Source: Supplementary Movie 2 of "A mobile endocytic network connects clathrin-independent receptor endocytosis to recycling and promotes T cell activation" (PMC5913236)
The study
The authors follow the T cell receptor subunit TCRζ in human Jurkat T cells, using photoactivation to label protein in a restricted area of the plasma membrane and live imaging to see what becomes of it.

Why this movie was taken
It is the activated-cell example for TCRζ; companion movies show TCRζ on a non-activating surface and the kinase Lck on an activating one. Jurkat cells express TCRζ fused to photoactivatable mCherry (PA-mCherry), which becomes fluorescent only after 405 nm light. Cells sat on glass coated with anti-CD3ε and anti-CD28 antibodies, which activate them, at 37 °C. A region of the outer membrane was briefly illuminated at 405 nm, then the cell was imaged by confocal microscopy for 250 s. Single panel, greyscale; white is PA-mCherry signal. There are 33 frames; the methods put the first frame after the pulse at frame 3, about 17 s after acquisition starts. No clock, scale bar or mark of the illuminated region is seen in the two frames checked.

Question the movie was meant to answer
Where is photoactivated TCRζ found over time after the pulse in an activated T cell, and how does its distribution change?

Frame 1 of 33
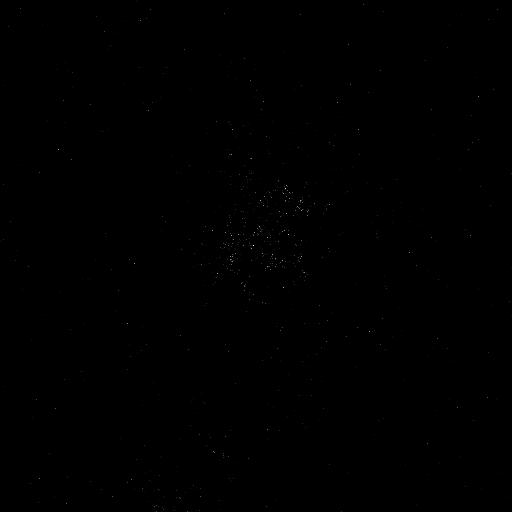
This Jurkat T cell is about to reveal what it does with one cohort of its antigen receptors. TCRζ is the receptor's signalling subunit: a disulphide-linked dimer with almost no extracellular part and long cytoplasmic tails, whose ITAM motifs are phosphorylated by Lck and then recruit ZAP-70. From other work, T cells constantly internalise receptor into endosomes and recycle much of it to the surface, and receptor engagement shifts the balance toward less recycling and more degradation (PMC6616304). Here anti-CD3ε holds and triggers the receptor complex while anti-CD28 supplies costimulation, so the cell is expected to be signalling, although nothing in this frame reports that.

The 405 nm pulse is aimed at the TCRζ in one patch of plasma membrane. Signal that later appears elsewhere should therefore be mostly older protein that moved from there, by sliding within the membrane or by endocytosis and vesicle transport, rather than newly made protein. The selection is not perfect, because one-photon light also converts protein above and below the focal plane (PMC6763463).

For now the pulse has not come and the TCRζ pool is essentially dark. Only a very faint, irregular haze marks the cell, with a hint of another at the field's edge, probably autofluorescence or a little spontaneously converted PA-mCherry. No membrane outline or vesicles can be resolved, making this the baseline for judging later signal.

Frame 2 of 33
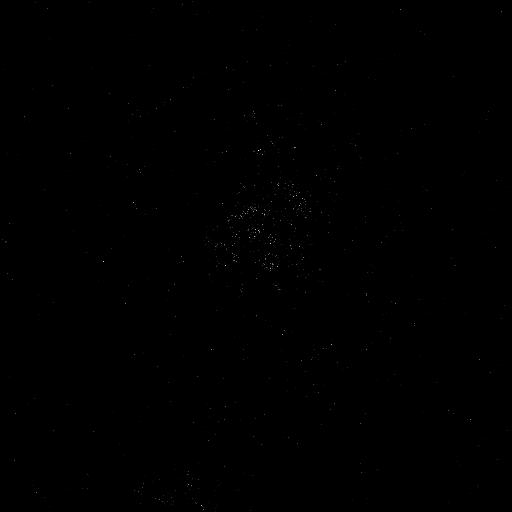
The cell's TCRζ is still dark: the pulse has not yet converted any PA-mCherry, and the same faint haze sits in one compact area with no cell outline around it, while the neighbour at the field's edge is just as dim. The haze is patchy in a slightly different pattern, but at so few photons this is no more than noise between two scans, so it should not be read as receptor moving.

The steadiness is useful. Imaging light alone is not visibly switching on TCRζ over this interval, so a sudden rise after the pulse can be credited to the 405 nm light. The dark frames say nothing about whether the receptor itself is idle: on anti-CD3ε the cell is probably already internalising and recycling TCRζ, but unconverted protein makes that traffic invisible. Receptor already in endosomes before the pulse should stay dark too, unless the 405 nm light reaches it.

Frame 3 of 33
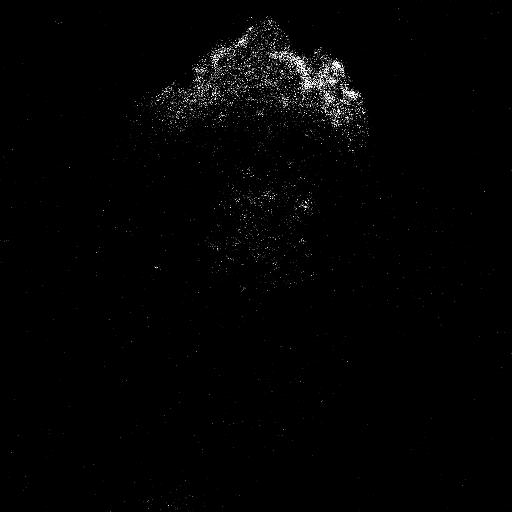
The pulse has lit a cohort of TCRζ along one margin of the cell, giving this receptor pool a known starting place. The signal jumps from almost nothing within one frame interval, so it reports photoconversion, not receptor arriving or being made. It forms a broad, lobed band rather than a thin line, probably because the spread margin of the activated cell is a membrane sheet seen partly face-on. Its brighter arcs and knobs could be actin-driven ruffles where membrane is folded, or receptor clusters; one frame cannot separate these.

TCRζ fades gradually toward the cell interior, which could reflect the soft edge of the light or early diffusion in the membrane. Beyond a dark gap, the central haze marks only the cell's middle, and it has roughly doubled across the pulse, with one slightly brighter spot. A step this quick is more simply explained by stray 405 nm light converting a little TCRζ already in the middle than by endocytosis, so this brighter level, not the dark frames, is the fair starting point for judging delivery.

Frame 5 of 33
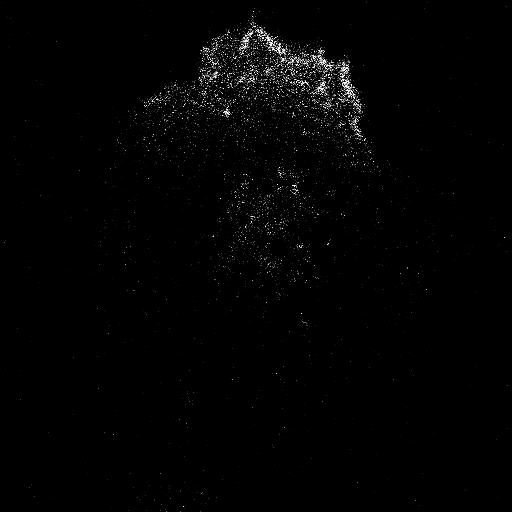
The labelled TCRζ is spreading out from its starting patch, most simply by lateral diffusion through the plasma membrane. Its inner border has softened and moved into the formerly dark gap, and signal reaches further back along both flanks. The original band thins while the cell's total signal barely changes, so spread accounts for most of the thinning and bleaching for little. Speed and smoothness fit a mobile membrane protein, so most of this cohort is probably not held fast by anti-CD3ε.

The margin itself is restless: the bright arcs rearrange from frame to frame and a thin spike now projects from the tip. This favours actin-driven folds and ruffles over stable receptor clusters as the source of the arcs.

One compact TCRζ spot stands out at the band's inner edge and stays almost in place over two successive frames. It could be an early endosome, a surface cluster or a membrane fold. The central signal has crept up by about a third since frame 3 while the area just around it has not, a first hint that receptor is reaching the cell's middle, though two frames of such sparse signal cannot establish delivery.

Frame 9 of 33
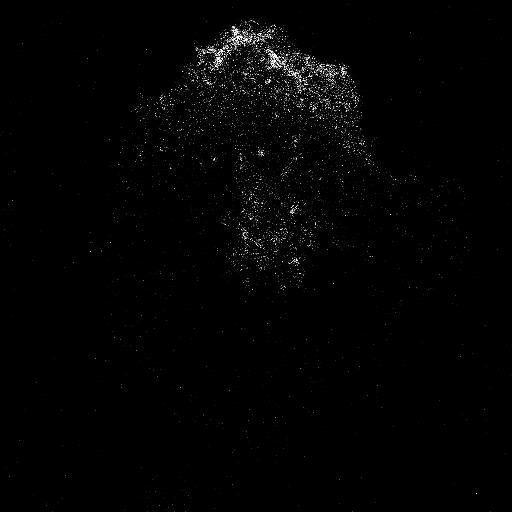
Labelled TCRζ is now spread thinly across most of the gap between its starting margin and the cell's middle, and a faint trace follows the edge far down one flank. Lateral diffusion still explains this smooth spread best. The front margin keeps remodelling its bright folds.

The cell's middle is gaining TCRζ steadily: its signal is now more than three times the pre-pulse haze and nearly twice that just after the pulse. Faint strands bridge toward it and a few small puncta show inside, which fits early delivery to a central endosomal compartment, although diffusion of surface receptor over the middle could contribute.

Some receptor may also be entering vesicles. The compact spot at the inner edge of the band brightened and crept slightly toward the front through frame 8, then was gone by frame 9. Lasting over several scans while the folds around it changed makes a membrane ruffle less likely; a receptor cluster or forming endosome fits better. A second, weaker spot shows between band and centre in frame 7 only, and in frame 9 another appears deeper, where nothing was visible in frames 6 to 8. Either earlier spot, or neither, could be its source, so no carrier can yet be followed inward.

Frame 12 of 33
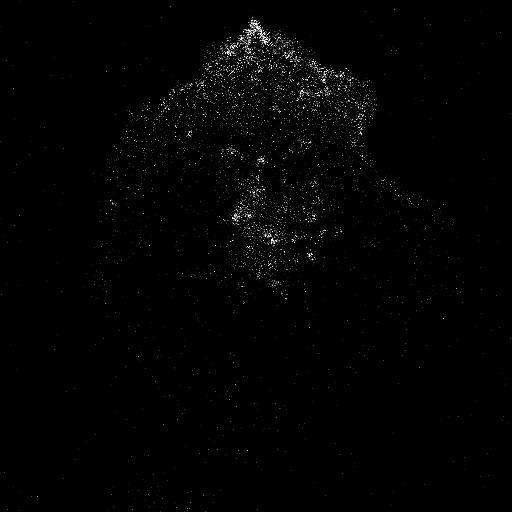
Labelled TCRζ keeps gathering in the central compartment while the rest of the cohort spreads in the membrane. The middle of the cell now carries about twice the signal it had just after the pulse and is more clumped, with several puncta; one holds its place over the last two frames, while others change between scans. Simple diffusion along the surface should not leave the centre brighter than the dimmer zones around it, so endosomes, probably clustered near the centrosome, fit better. A thicker or folded central membrane remains possible.

The deeper spot noted at frame 9 is a real structure: it persists through all four frames, brightest in frame 11, and creeps slightly inward. An endosome is likely, and so slow a drift looks more like a tethered or confined carrier than one running along a microtubule.

At the front, TCRζ thins and evens out as the bright arcs give way to a pointed tip. Faint signal follows both flanks further back, including a second shoulder, consistent with continued lateral diffusion.

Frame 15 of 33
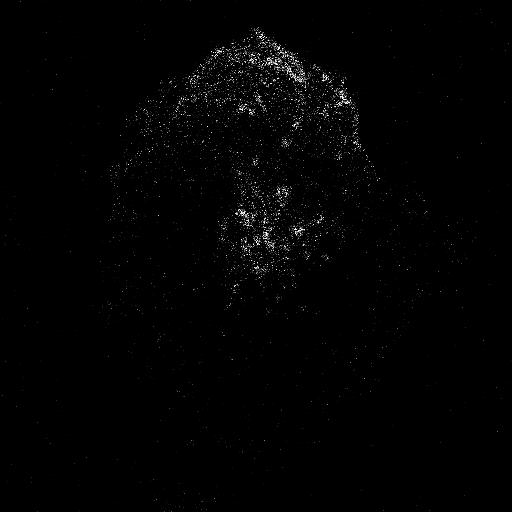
Labelled TCRζ is building up as discrete structures in the middle of the cell, which now looks about as bright as the front where the cohort began. Two central clumps, one at the compartment's edge and one deeper, keep roughly their places through all four frames, and other bright spots are distinct around them in frame 15. Persistent clumps beside much dimmer surroundings strengthen the case for clustered endosomes over diffusion alone, though a folded central membrane is still not excluded.

The route in is less clear. The deeper spot between front and centre fades at its own place in frame 13, while a brighter one appears to its side for that frame only, a jump several times its earlier step. It may be a different carrier, and afterwards only weak spots lie near either place while others appear closer to the front, so none can be followed as one carrier.

At the front, a bright arc of membrane shifts from the edge slightly inward between frames 13 and 15, as a ruffle carried by retrograde actin flow probably would. One projecting corner draws in and rounds off, so the spread margin is still being reshaped while its TCRζ continues to thin.

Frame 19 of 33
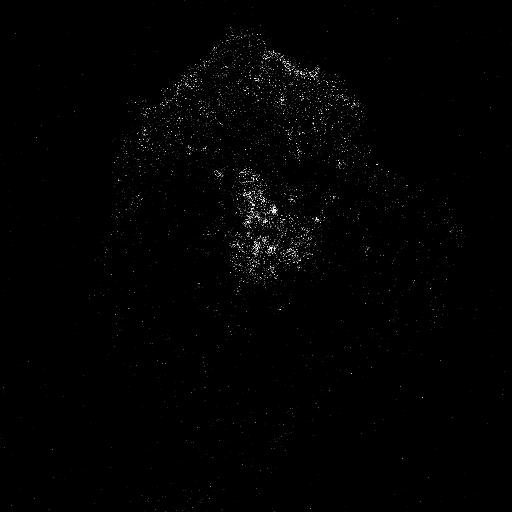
The balance of labelled TCRζ has tipped toward the cell's interior: about two minutes after the pulse, the central compartment is the brightest part of the cell, while the front where the cohort started has lost about half its signal since frame 15 and is thin and mostly even. The centre's lead alone could come from the front emptying by spread, but the central signal also rises by roughly a tenth to a fifth while the cell's total falls, which points to continuing delivery. The compartment keeps its place and an extension toward the front from frame 16 onward, but its internal puncta rearrange between scans, and the two clumps I followed earlier can no longer be picked out with confidence. That fits a cluster of moving endosomes, probably pericentrosomal recycling or sorting endosomes, better than a folded membrane.

One compact, bright TCRζ spot appears between front and centre in frame 17 only. Dimmer spots then lie at the compartment's near edge, so it may be a carrier arriving, but the link is unproven.

At the front, the bright ruffle arcs fade by frame 18, leaving a thin rim by frame 19. Faint TCRζ along the rear shoulder indicates continued lateral spread.

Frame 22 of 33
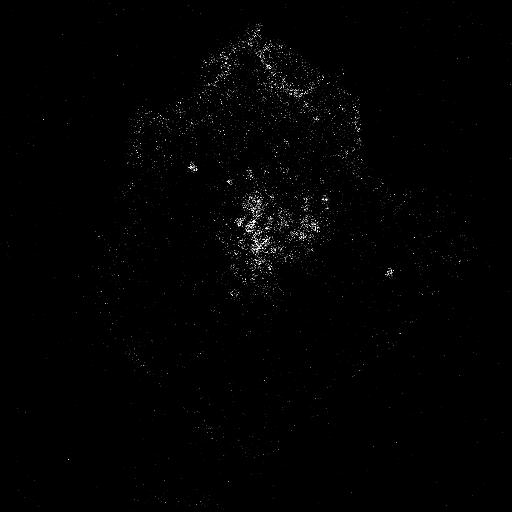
Labelled TCRζ now sits in isolated carriers outside the central compartment, strengthening the case for vesicle traffic. One compact spot near the flank appears in frame 20 and creeps inward through frame 22. Another, on the opposite side, appears in frame 21, brightens and shifts slightly outward. A third stays nearly still at the compartment's edge. These are probably endosomes; neither the slow inward drift nor the outward shift shows where a carrier came from, so the latter is not proof of recycling.

The central compartment stays brightest but reshapes at each scan, opening into forked strands in frame 21 and clumping again by frame 22. That suits a tubulovesicular endosomal network.

At the front, a curved fold moves steadily inward while thin TCRζ-bearing membrane now lies beyond it, consistent with retrograde actin flow behind a fresh protrusion. A faint rim now traces parts of the cell's far edge, so surface TCRζ has probably diffused around most of the cell.

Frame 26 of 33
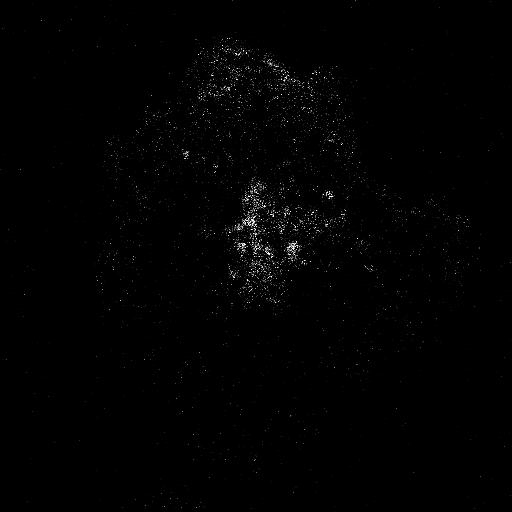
About three minutes after the pulse, the activated cell still holds its brightest labelled TCRζ in the central compartment, with no clear further gain. This compartment is dense and clumped in frames 23 and 24, strand-like in frame 25, and looser in frame 26, where a compact spot stands out where a curved arm had been. That probably reflects endosomes regrouping or fusing, though focus shifts could contribute.

Of the three carriers, the one at the compartment's edge is the most durable, hardly moving through frame 26 though hard to pick out in frame 25, as a tethered or docked endosome might. The flank carrier moves inward by frame 23, then becomes faint; a spot nearer the flank in frames 25 and 26 may be a reversal or a different vesicle. The opposite carrier fades by frame 24, with no evidence of fusion at the surface.

At the front, the curved fold moves a little further inward in frame 23 and dissolves by frame 24 as the pointed tip retracts. A new bright edge follows, with a small lobe extending beyond it, so ruffling continues. On the far rim TCRζ is sparse but, over these four frames together, still clearly above background and brighter than the membrane just inside it, so receptor that spread around the cell remains at the surface there.

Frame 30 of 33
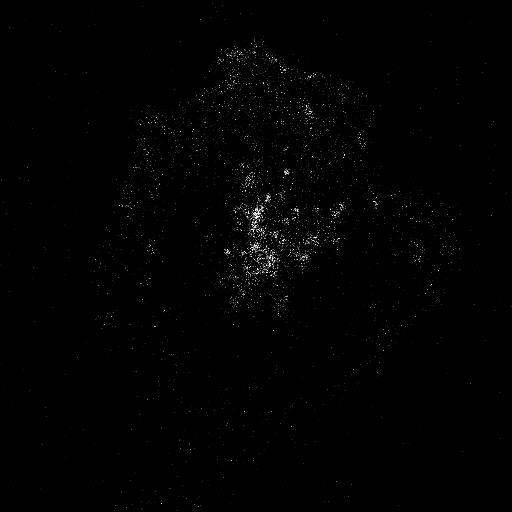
The labelled TCRζ now seems to divide between a persistent central store and a thin surface pool, about three and a half minutes after the pulse. The central compartment stays brightest without a clear gain, so delivery may be roughly offset by bleaching and any exit. Its shape still changes at each scan, from strands to clumps to a looser cluster, yet one dense clump on its frontward side holds its place through frame 30, probably a larger or grouped endosome.

Smaller carriers are shorter-lived. The edge carrier I called most durable is gone by frame 27, so it may have merged or left focus. The flank spot edges slightly frontward through frame 28, then disappears. A bright spot behind the front appears in frame 27; whether the later, shifted and elongated signals are the same object is unclear.

One side of the front draws back while the notch beside the lobe fills in. Faint TCRζ traces both flanks and the rear shoulder, supporting lateral spread around much of the cell.

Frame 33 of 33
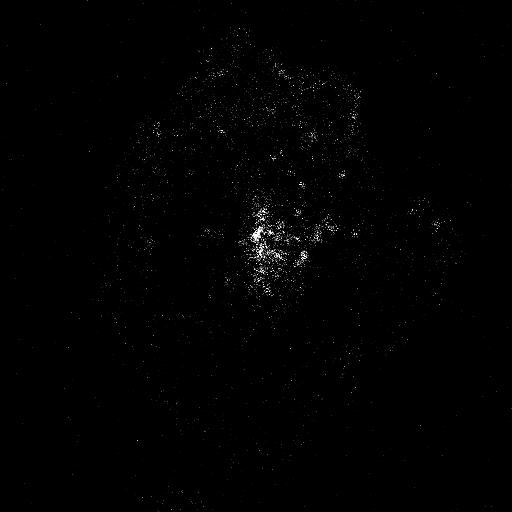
By the end of the recording, nearly four minutes after the pulse, the activated cell has turned a patch of surface TCRζ into two pools: a concentrated central one and a sparse one around the periphery. The dense clump I followed to frame 30 splits into two adjacent foci in frame 31, then becomes brighter and more compact in a position further from the front, and the strand ahead of it thins by frame 33. Endosomes gathering or fusing near the centrosome would fit, though refocusing could also sharpen the clump.

Small carriers remain between surface and centre, which suggests that traffic continues. One near the flank is distinct in frame 31 and then weakens in place. Another, on the opposite side of the central compartment, holds its position in frames 32 and 33. None can be followed into the centre.

The tip thins and the notch beside it smooths over, so the front is still remodelling. Faint TCRζ now outlines much of the far edge, supporting lateral spread around the cell. The movie thus favours diffusion plus endocytic delivery, but cannot distinguish recycling from degradation or show that activation drives the uptake.

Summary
TCRζ, the antigen receptor's signalling subunit, moves within the plasma membrane and probably through endosomes. The 405 nm pulse made one surface cohort visible at a spread margin of this Jurkat cell in frame 3 (about 17 s after acquisition began). By frames 5 to 9 (about 15 to 50 s after the pulse), TCRζ had spread smoothly inward and along the flanks, best explained by lateral diffusion. The cell's middle doubled in brightness across the pulse itself, then climbed without a clear lag: to nearly twice that level by frame 9 and about three times by frames 22 to 25 (two and a half minutes or more), after which it levelled off. It matched the front by about frame 15 (95 s) and was the brightest region by frame 19 (two minutes), while the front thinned through spread, probable uptake and some bleaching. Compact carriers came and went from frame 4 onward and stood well clear of other signal in frames 17 and 20 to 22. By frame 33 (nearly four minutes) a compact central clump stood beside a faint peripheral pool that had reached the far edge. Clustered, probably pericentrosomal, endosomes fit this best. The front kept ruffling throughout.

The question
The movie answers this partly. Photoactivated TCRζ starts at one margin (frame 3), spreads through the membrane (clearest in frames 5 to 9), gathers centrally over the same period and until about frame 22, and remains there beside a sparse surface pool (frames 22 to 33). The compartment's share of the cell's signal rises from about 2% to over 20%. The redistribution is clear; its route is inferred. Endocytosis is likely because persistent central structures and separate puncta appear, but no carrier was followed from surface to centre. Stray 405 nm conversion of receptor already inside could explain the central step at the pulse, but not the later gain. In the companion Lck cell, a membrane protein lit the same way evens out across the cell with only a modest central excess, so spread alone does not readily give so strong a focus. No marker identifies the compartment. Nor can one cell show that activation drives the uptake: the companion TCRζ cell on a non-activating surface also fills with bright internal puncta within about a minute, though they stay scattered rather than forming one central cluster.

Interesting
First, TCRζ gathers where the faint haze lay before the pulse. Incoming receptor may be joining an existing endosomal store (moderately sure). The Lck cell has a central haze too, so the haze itself may be autofluorescence or not specific to TCRζ; untransfected cells would test this. In other work, internalised TCRζ rapidly enters Rab4 and Rab5 endosomes, and TCRζ photoactivated in the cell's centre returns to the surface (PMC6763463). Rab11a and centrosome markers in this assay would show which compartment fills here.

Second, much of the cohort spreads within a minute despite anti-CD3ε on the glass. Antibody may hold only receptor at the contact, leaving other membrane free (spread fairly sure, explanation tentative). Photoactivation restricted to the contact by TIRF, compared with the upper membrane, plus single-molecule tracking, could separate these.

Third, a curved TCRζ-bearing fold moves inward at the front in frames 20 to 23 as thin membrane appears beyond it. Actin flow may carry folded membrane, and perhaps receptor, inward (ruffling likely, receptor transport a guess). F-actin and a neutral membrane marker, with and without Arp2/3 inhibition, would tell whether TCRζ is enriched or uptake depends on this flow.

